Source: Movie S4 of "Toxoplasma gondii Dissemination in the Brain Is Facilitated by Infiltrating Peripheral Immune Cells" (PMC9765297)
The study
The authors use 2-photon time-lapse imaging through a cranial window in living mice to follow extracellular parasites and parasite-infected cells in the brain during acute infection, and ask how the parasite spreads within this tissue.

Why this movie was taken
It examines an infected cell in relation to brain blood vessels, 8 days after infection. The mouse expresses eGFP-claudin-5, a tight junction protein fusion that outlines blood vessels (green). The parasites are type II T. gondii expressing tdTomato (red); the large red object is a vacuole holding multiple parasites. The host cell itself is not labelled. Smaller orange spots are not identified for this movie. Single panel, 56 frames, one every 0.5 to 1 min, 37 min in total; no clock or scale bar is printed. The field of view was repositioned twice during recording, so sudden shifts of the whole scene come from the operator.

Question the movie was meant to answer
Does the parasite vacuole change position or shape over time, and how does it relate to the nearby vessels?

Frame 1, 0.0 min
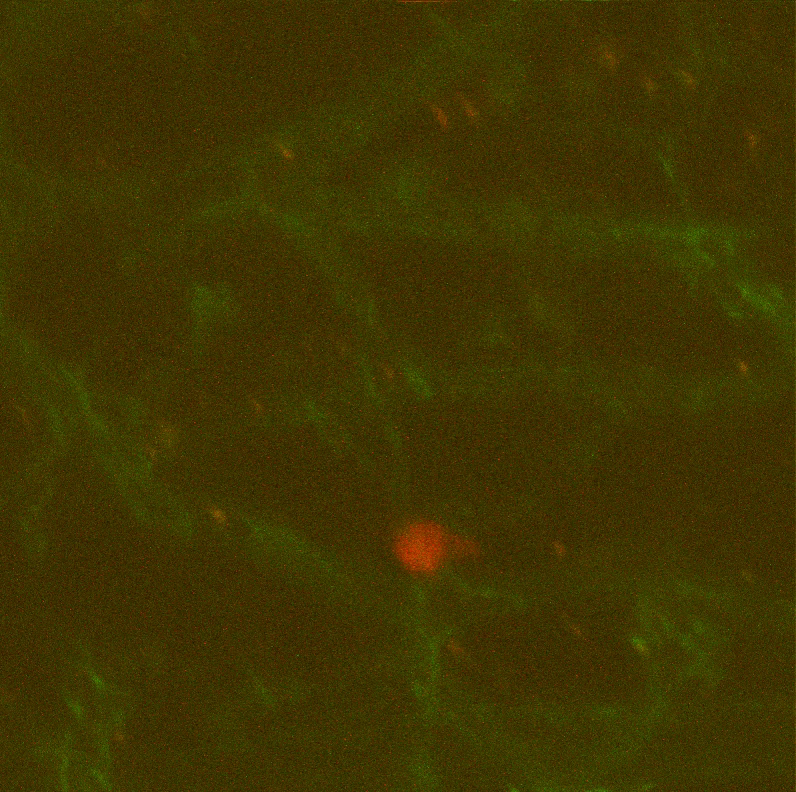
Toxoplasma occupies a host cell in the living mouse brain, close to small blood vessels. Endothelial cells line these vessels and seal their contacts with tight junctions, where claudin-5 helps form the blood-brain barrier; the eGFP fusion therefore marks vessel walls as seams and strands, while blood and surrounding brain tissue stay dark. Parasites can arrive through the blood, then invade a cell and divide inside a parasitophorous vacuole. In other work, infected dendritic cells and microglia become highly migratory in culture and may carry parasites, whereas infected astrocytes do not speed up [PMC4583262, PMC6436526]. Because this host is unlabelled, movement and shape of its tdTomato cargo are the main clues to its behaviour.

At the start, tdTomato parasites fill a compact, rounded vacuole too tightly packed to count individually. A dimmer tdTomato extension protrudes from one side, perhaps a second parasite group, parasites slightly out of focus, or a vacuole deformed by its host. The vacuole overlaps a fine claudin-5-lined vessel just beside its junction with a larger one, but this single view cannot tell whether the host is inside, attached to or merely above or below the vessel. Whether it moves is still open; the fixed vessels give the reference.

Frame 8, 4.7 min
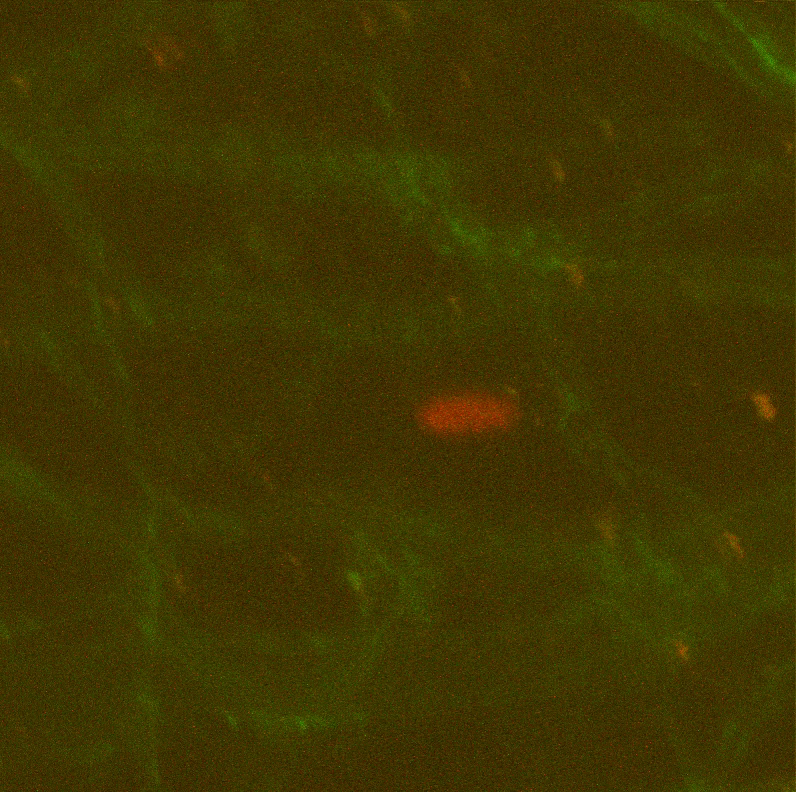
The host cell is probably crawling through the brain, carrying and deforming its parasite cargo. Measured against the vessel branches, which discounts the operator's repositioning, the tdTomato vacuole has left its starting vessel and travelled about six times its initial rounded width. It advances gradually at first, fastest between 1.3 and 2.7 min, nearly stalls while bending around 3.4 to 4.0 min, then advances again. Its early dim extension pointed in the direction of travel, so it may have been cargo already shifting forward.

The cargo becomes two-lobed, compacts, elongates, folds and is now a straight rod. All of it moves together, and no parasites are seen leaving, which favours transport by a motile host, probably an immune cell, over individual parasite gliding. Shape cannot settle whether this is one pliable vacuole or two adjoining ones. The path crosses a gap between claudin-5-marked vessels and is far slower than blood flow, suggesting migration through tissue, though depth is unresolved.

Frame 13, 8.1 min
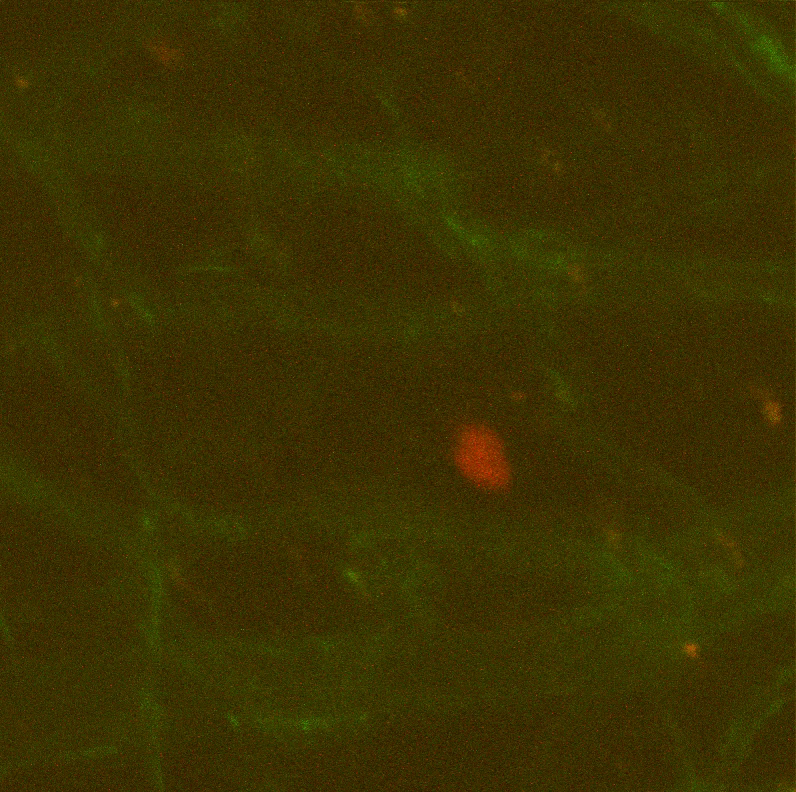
The host cell has probably stopped its forward crawl and is changing direction. At 5.4 min the tdTomato cargo is still edging forward, shortening from a rod into a lemon shape whose pointed end approaches a claudin-5-marked strand. By 6.7 min at the latest that end has drawn back, and the cargo has shifted sideways by nearly its own width to lie as a compact oval turned across its former axis. It then stays within a fraction of its width of one spot through 7.4 min, with only modest changes in outline. The 6.1 and 8.1 min views are the same image, so one of them is out of place: they cannot show a return to an earlier shape, and either the arrival or the end of the pause is less closely timed than it seems.

Motile immune cells in other tissues alternate between elongated runs and rounder pauses in which they form a new front, and that would explain a soft vacuole shortening as its host stops. Tilting in depth could also shorten it. The approach does not establish vessel contact or entry. The parasites still stay together.

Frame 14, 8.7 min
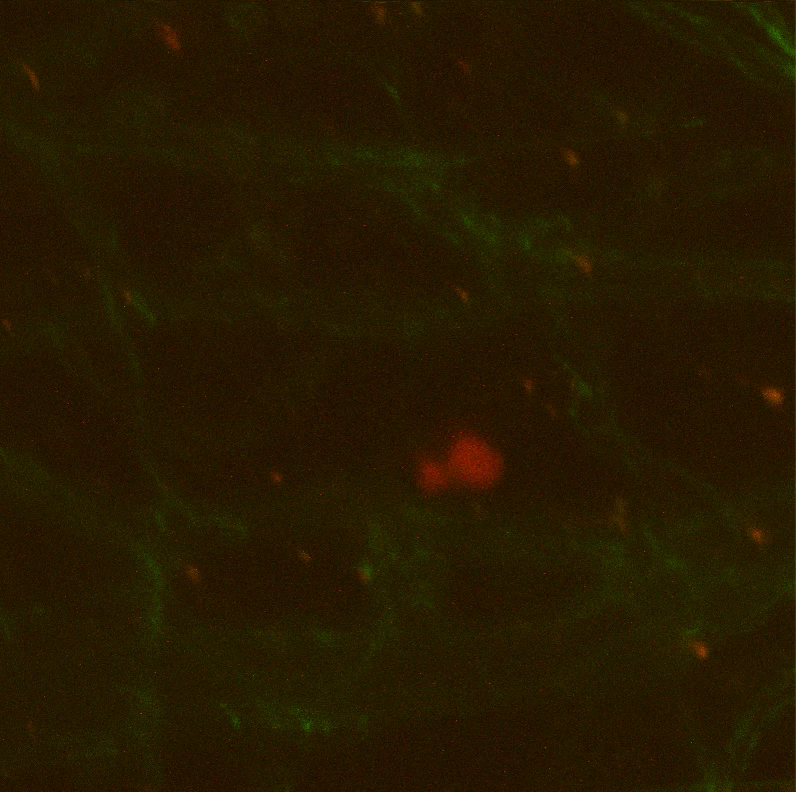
The host cell probably starts pushing its parasite cargo out on a new side, away from the claudin-5-marked strand it had approached. The single tdTomato oval becomes a rounder main mass joined to a smaller, slightly dimmer lobe; because the preceding image repeats an earlier one, the change took between half a minute and about 1.3 min. Against the surrounding vessels, the main mass shifts toward that lobe by only about a third of its width, so this is mostly a change of shape.

Parasite division takes hours, far too slow to produce the lobe. Cytoskeletal forces in a turning host could squeeze one soft vacuole or separate two that had overlapped; the narrow, still fluorescent junction gives no sign of parasite escape. The image background drops here, but the lobe's site held no tdTomato signal in the preceding views, so clearer contrast alone did not reveal it. A small change in focal depth could still have brought a lobe into view, although the vessels keep their contrast. If the host is reversing, the main mass should follow the lobe, as it followed the early extension.

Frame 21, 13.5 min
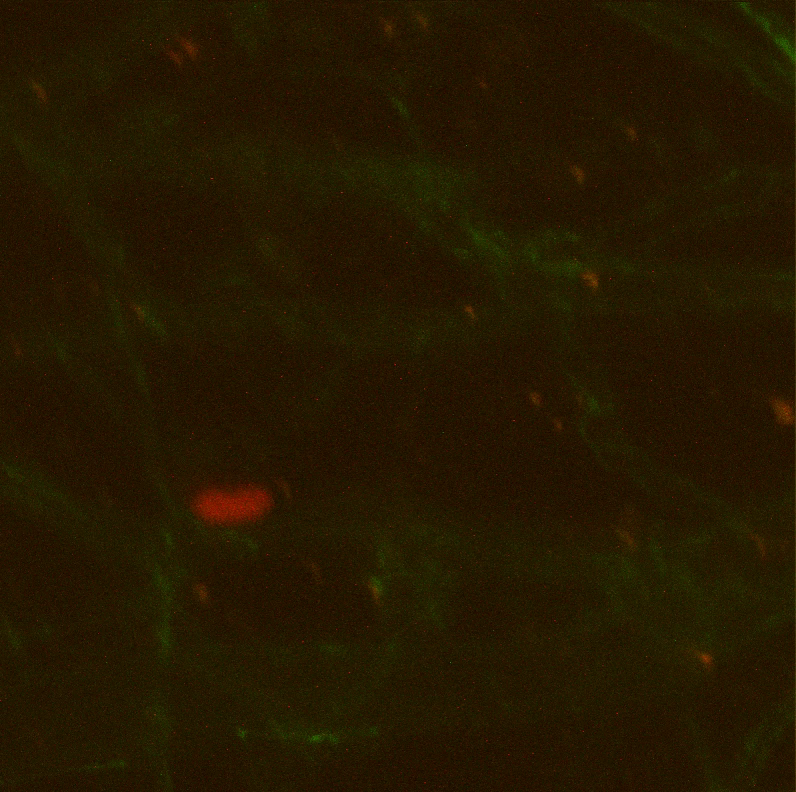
The host cell has repolarised and is crawling again, carrying its parasites away from the strand where it paused and back toward the fine vessel beside which it began. The reversal prediction holds: by 9.4 min the main tdTomato mass has moved about its own width toward the side lobe, which is no longer separate. The run then hesitates. Through 10.8 min the cargo makes little headway and bulges in several directions, probably as competing protrusions and cortical contractions deform the soft host.

The cargo then lengthens along the travel axis and gains speed, covering roughly its own rounded width between each of the last frames. It ends nearly five such widths from its 8.7 min position, as a narrow rod beside the claudin-5-marked branch. From 9.4 min the return lies within about a third of a width of the outward path, so the host may be reusing an easy route through the tissue; one track cannot prove that. This repeated link between elongation and displacement supports amoeboid transport by an immune cell. The small spot now behind the rod was there earlier, so it is not a shed parasite. Proximity in one plane does not show vessel contact.

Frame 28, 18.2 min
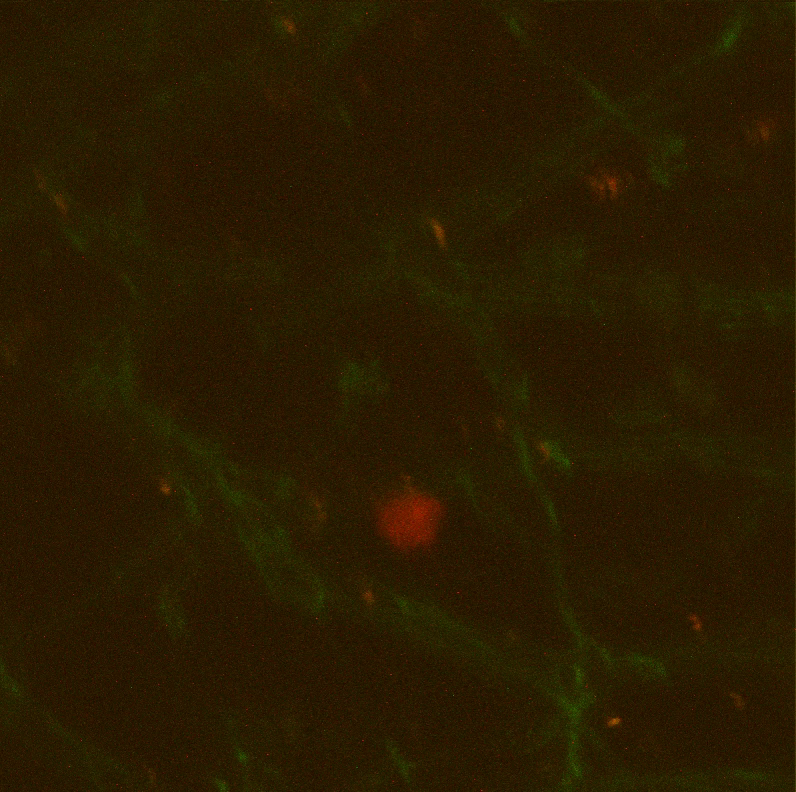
The host cell passes its starting place, crosses the line of the fine claudin-5-marked vessel there, runs on, then rounds up. At 14.1 min a dim part of the tdTomato cargo reaches ahead to the vessel; by 14.8 min the main mass lies beyond it, about a third of a width from where it sat at 0 min, with a dim lobe trailing. That sequence suggests a soft vacuole, or two adjoining ones, drawn forward within a crawling cell. Because the cargo crosses the vessel at a steep angle instead of following it, the host probably passes above or below this vessel rather than along its lumen.

The operator then recentres the field, but the same vessel junction shows the cargo advanced more than three rounded widths farther by 16.1 min, into the space between two converging vessels. This is the largest step so far, though recentring may have lengthened the interval. There the cargo changes from a wedge to a near-sphere and drifts slowly back toward the fine vessel, by about its own width. The host has probably lost its front again. The thin tip at 16.1 min overlaps a spot that stays behind, so it does not show parasite release.

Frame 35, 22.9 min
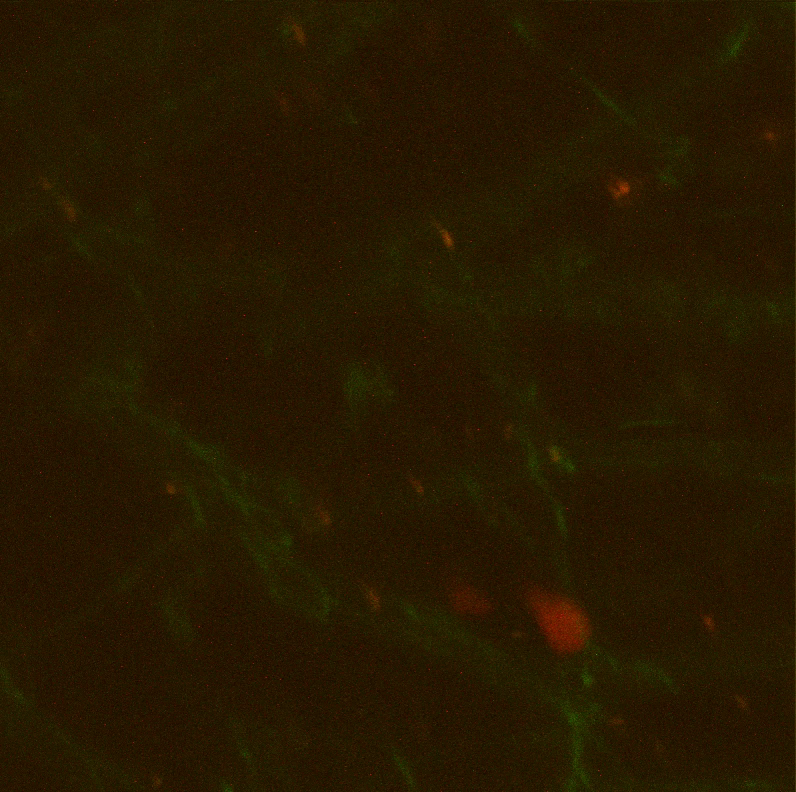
The host cell has formed a new front and carried its cargo toward the junction of the two converging claudin-5-marked vessels, and part of that cargo now appears separate. The rounded tdTomato mass first bulges, then by 20.2 min sends a dim, narrow extension ahead. At 20.9 min it is drawn into a band nearly three rounded widths long, and by 21.5 min the bulk lies at the far end with a dim tail. The main mass moves about three widths between 20.2 and 21.5 min, then almost stops beside the finer vessel, within a quarter of a width of the place it occupied at 0 min. The total tdTomato signal stays nearly constant from 19.5 min, as expected if the same parasites are stretched and regathered rather than gained or lost. A soft vacuole squeezed through a narrow part of the crawling cell would explain this, though two adjoining vacuoles would too.

After the stop, the tail bends away, and by 22.9 min a dim patch with roughly a tenth of the signal lies apart from the main mass, off the tail's former line. It was therefore not simply dropped. Probably the host is extending a new protrusion holding some parasites, joined by a thin or out-of-focus bridge; fragmentation or release remains possible. If the host is reversing, the main mass should follow the patch.

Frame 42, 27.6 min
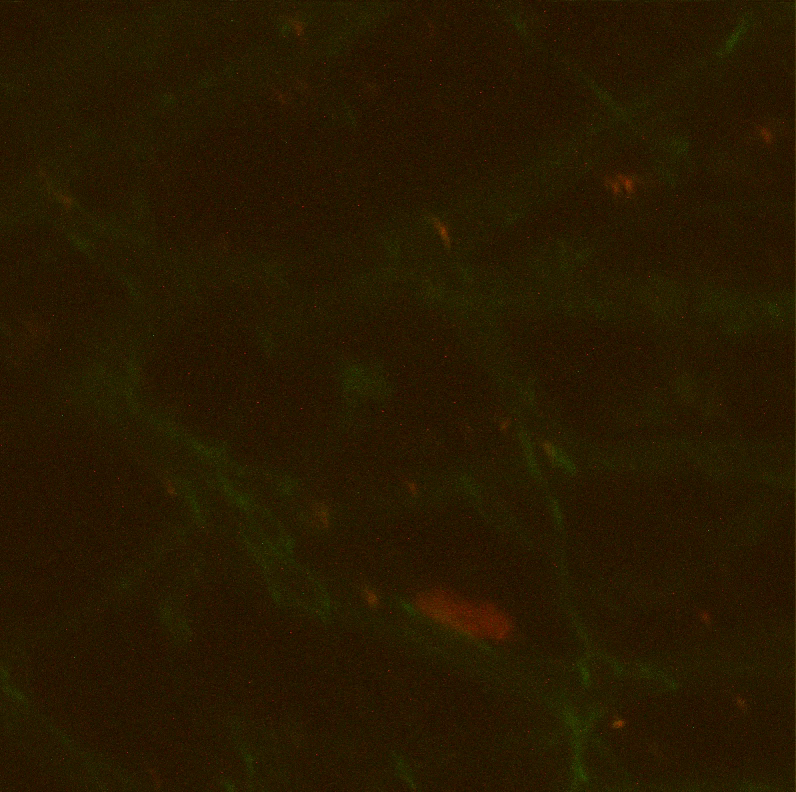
The host cell probably regathers its parasite cargo, reverses and crawls away from the finer vessel. At first the main tdTomato mass stays put and rounds up. The detached-looking patch also holds its place, then moves in toward the main mass by 24.2 min, and by 25.6 min the two form one body with a side lobe. This recovery weakens the case for parasite release. More likely, a thin or out-of-focus part of the host linked the two and contracted, although a second infected cell joining the first cannot be excluded.

The reversal prediction then holds, but only after that retraction: the joined mass moves lobe-first, becomes a blunt rod by 26.9 min and then a narrower one. It ends about two rounded widths back, over the patch's former position. The rod now lies parallel to the edge of the larger claudin-5-marked vessel, so the host may be following the vessel's outer surface. Unresolved depth leaves contact unproven.

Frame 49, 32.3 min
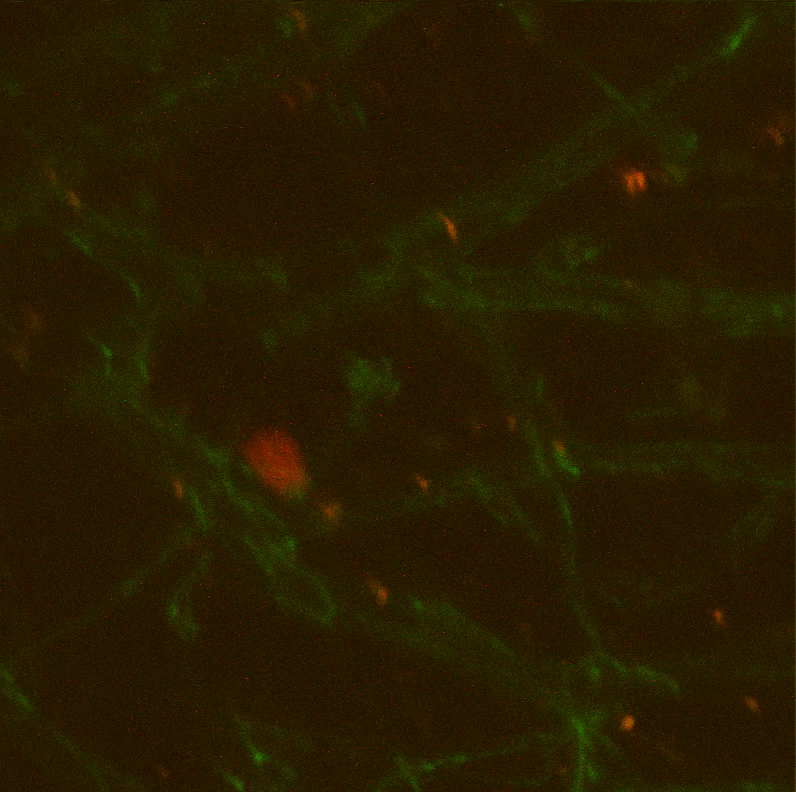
The host cell keeps backtracking, carrying its parasites away from the junction along one side of the larger claudin-5-marked vessel for nearly five rounded widths. The rod first slides along the vessel edge, then by 28.9 min shortens into an oval and moves slightly away from the wall. It pauses until 29.6 min almost exactly where it had been at 16.1 min. At 30.3 min it is drawn out again into a long, bent body lying across the line of a fine claudin-5-marked side branch, and by 30.9 min it is beyond that line as a blunter mass, 1.7 widths from its pause. It slows, and then moves on as a compact, more steeply turned oval.

The renewed advance therefore starts with a stretch, which upholds the link between elongation and speed; the last step, made as the cargo compacts, shows that the link is loose. The route stays roughly parallel to the larger vessel, which fits guidance along its outer side, perhaps in perivascular space, but the small gap and unresolved depth leave this a guess. Crossing the side branch again suggests passage above or below a vessel. The apparent tail at 30.9 to 31.6 min overlaps a stationary spot that is left behind, so I see no parasite release.

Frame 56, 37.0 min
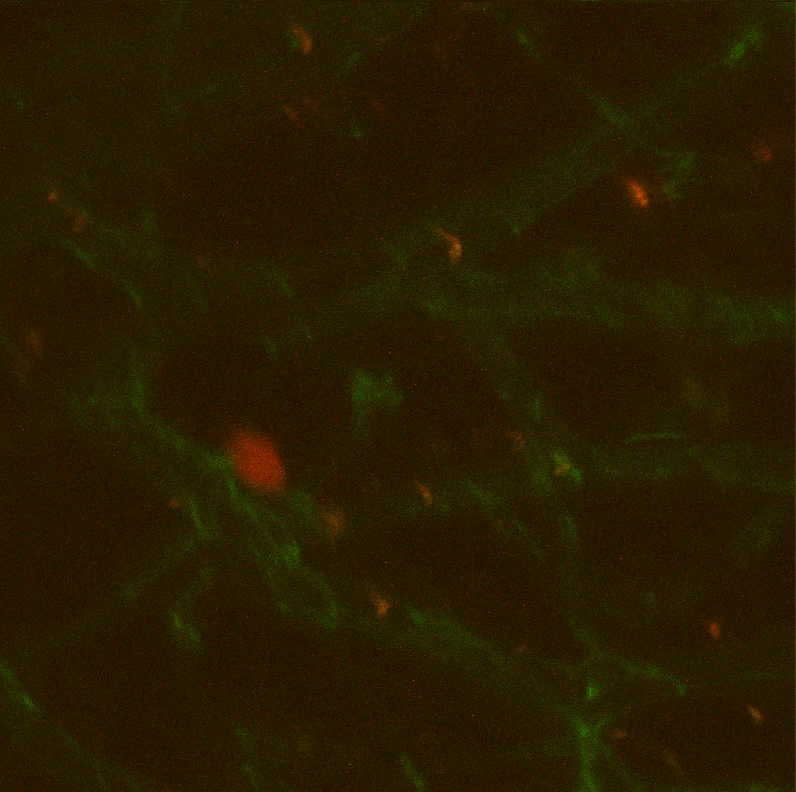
The host cell has mostly paused beside the larger claudin-5-marked vessel and probably begins to edge forward again at the end. Against the fixed vessel seams, its tdTomato cargo makes little net headway until about 35.7 min; it rocks in place, its long axis swinging by some 20 degrees and back, while it remains an oval of nearly constant proportions. It then slips by roughly a third of its width along the vessel, in its earlier direction of travel and toward the wall, so the gap between them nearly closes in this view. A new front may be forming, but the step is too small to call a run, and the narrowed gap does not prove adhesion or entry into the blood.

The parasites finish as one compact mass. Over 37 min, their repeated runs, pauses and reversals, with reversible deformation, fit carriage by a motile, probably immune, cell that both crosses and follows vessels. In the same study an infected microglial cell kept its place for 40 min while its processes moved, so a mobile infiltrating leukocyte is the better guess, although infected microglia do migrate in culture [PMC6436526]. The cell's identity and its depth relative to the vessel walls remain unresolved.

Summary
*Toxoplasma* divides inside a vacuole within a host cell, so a motile host can carry many parasites at once. Here tdTomato marks that cargo and eGFP-claudin-5 marks vessel walls, giving fixed landmarks. At 0 min the cargo overlaps a fine vessel beside its junction with a larger one. By 4.7 min it has travelled about six of its rounded widths away, folding and stretching on the way. The host pauses near a strand until about 8.7 min, then reverses along almost the same path, passes its starting place as it crosses the fine vessel's line by 14.8 min, and rounds up by 18.2 min between two converging vessels. It then stretches back toward their junction and stops from 21.5 to 25.6 min close to where it began; part of the cargo looks detached at 22.9 min but rejoins by 25.6 min. After another reversal, the host travels parallel to the larger vessel until 32.3 min, crossing a fine side branch around 30.3 min, mostly pauses, and creeps toward the vessel wall near 37.0 min. Amoeboid crawling by an immune cell probably drives this, with changing fronts and contractions deforming the soft vacuole.

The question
The movie clearly answers the first part: the vacuole changes both position and shape. Against the vessel junction, it lies on one side at 8.1 min and on the other at 18.2 min. It returns to its starting place at 21.5 min, yet ends at 37.0 min about seven rounded widths from it. It is round at 18.2 min, a long band at 20.9 min, a rod at 27.6 min and oval at 37.0 min, so deformation is reversible. The relation to vessels is answered only partly. The cargo crosses gaps, crosses the lines of fine vessels around 14.1 to 14.8 min and 30.3 min, and runs along a larger vessel from 26.9 to 32.3 min. Unresolved depth hides whether it touches, enters or passes over them. The host's identity remains inferred.

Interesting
First, the cargo is usually long when it moves and compact when it rests, and early side lobes or extensions often point where it goes next. Steps in which it is clearly elongated are typically close to one width per frame, against less than a fifth of a width when it is compact. The host's new front may pull the vacuole before the bulk follows. I am moderately confident, since tilting or focus changes could mimic some lobes and the cargo once moved on while compacting. Labelling host membrane and F-actin during volumetric imaging would test it.

Second, a tdTomato patch with about a tenth of the signal separates from the main mass by 22.9 min and rejoins by 25.6 min. Parasites may occupy two vacuoles, or one vacuole joined by a thin bridge, inside a stretched host; a second infected cell is possible. Confidence is low. Labels for host cytoplasm and vacuole membrane would distinguish these.

Third, the host revisits places: its first return runs within about a third of a width of its outward path until it nears the fine vessel, and it stops again at its starting point and at its 16.1 min position. It may patrol easy routes through the tissue, including perivascular space beside the larger vessel, or simply reverse without turning. The retracing is clear, but its cause is a low-confidence guess from one track. Labelling plasma, basement membrane and myeloid cells, then comparing many tracks with randomised paths, would test it.

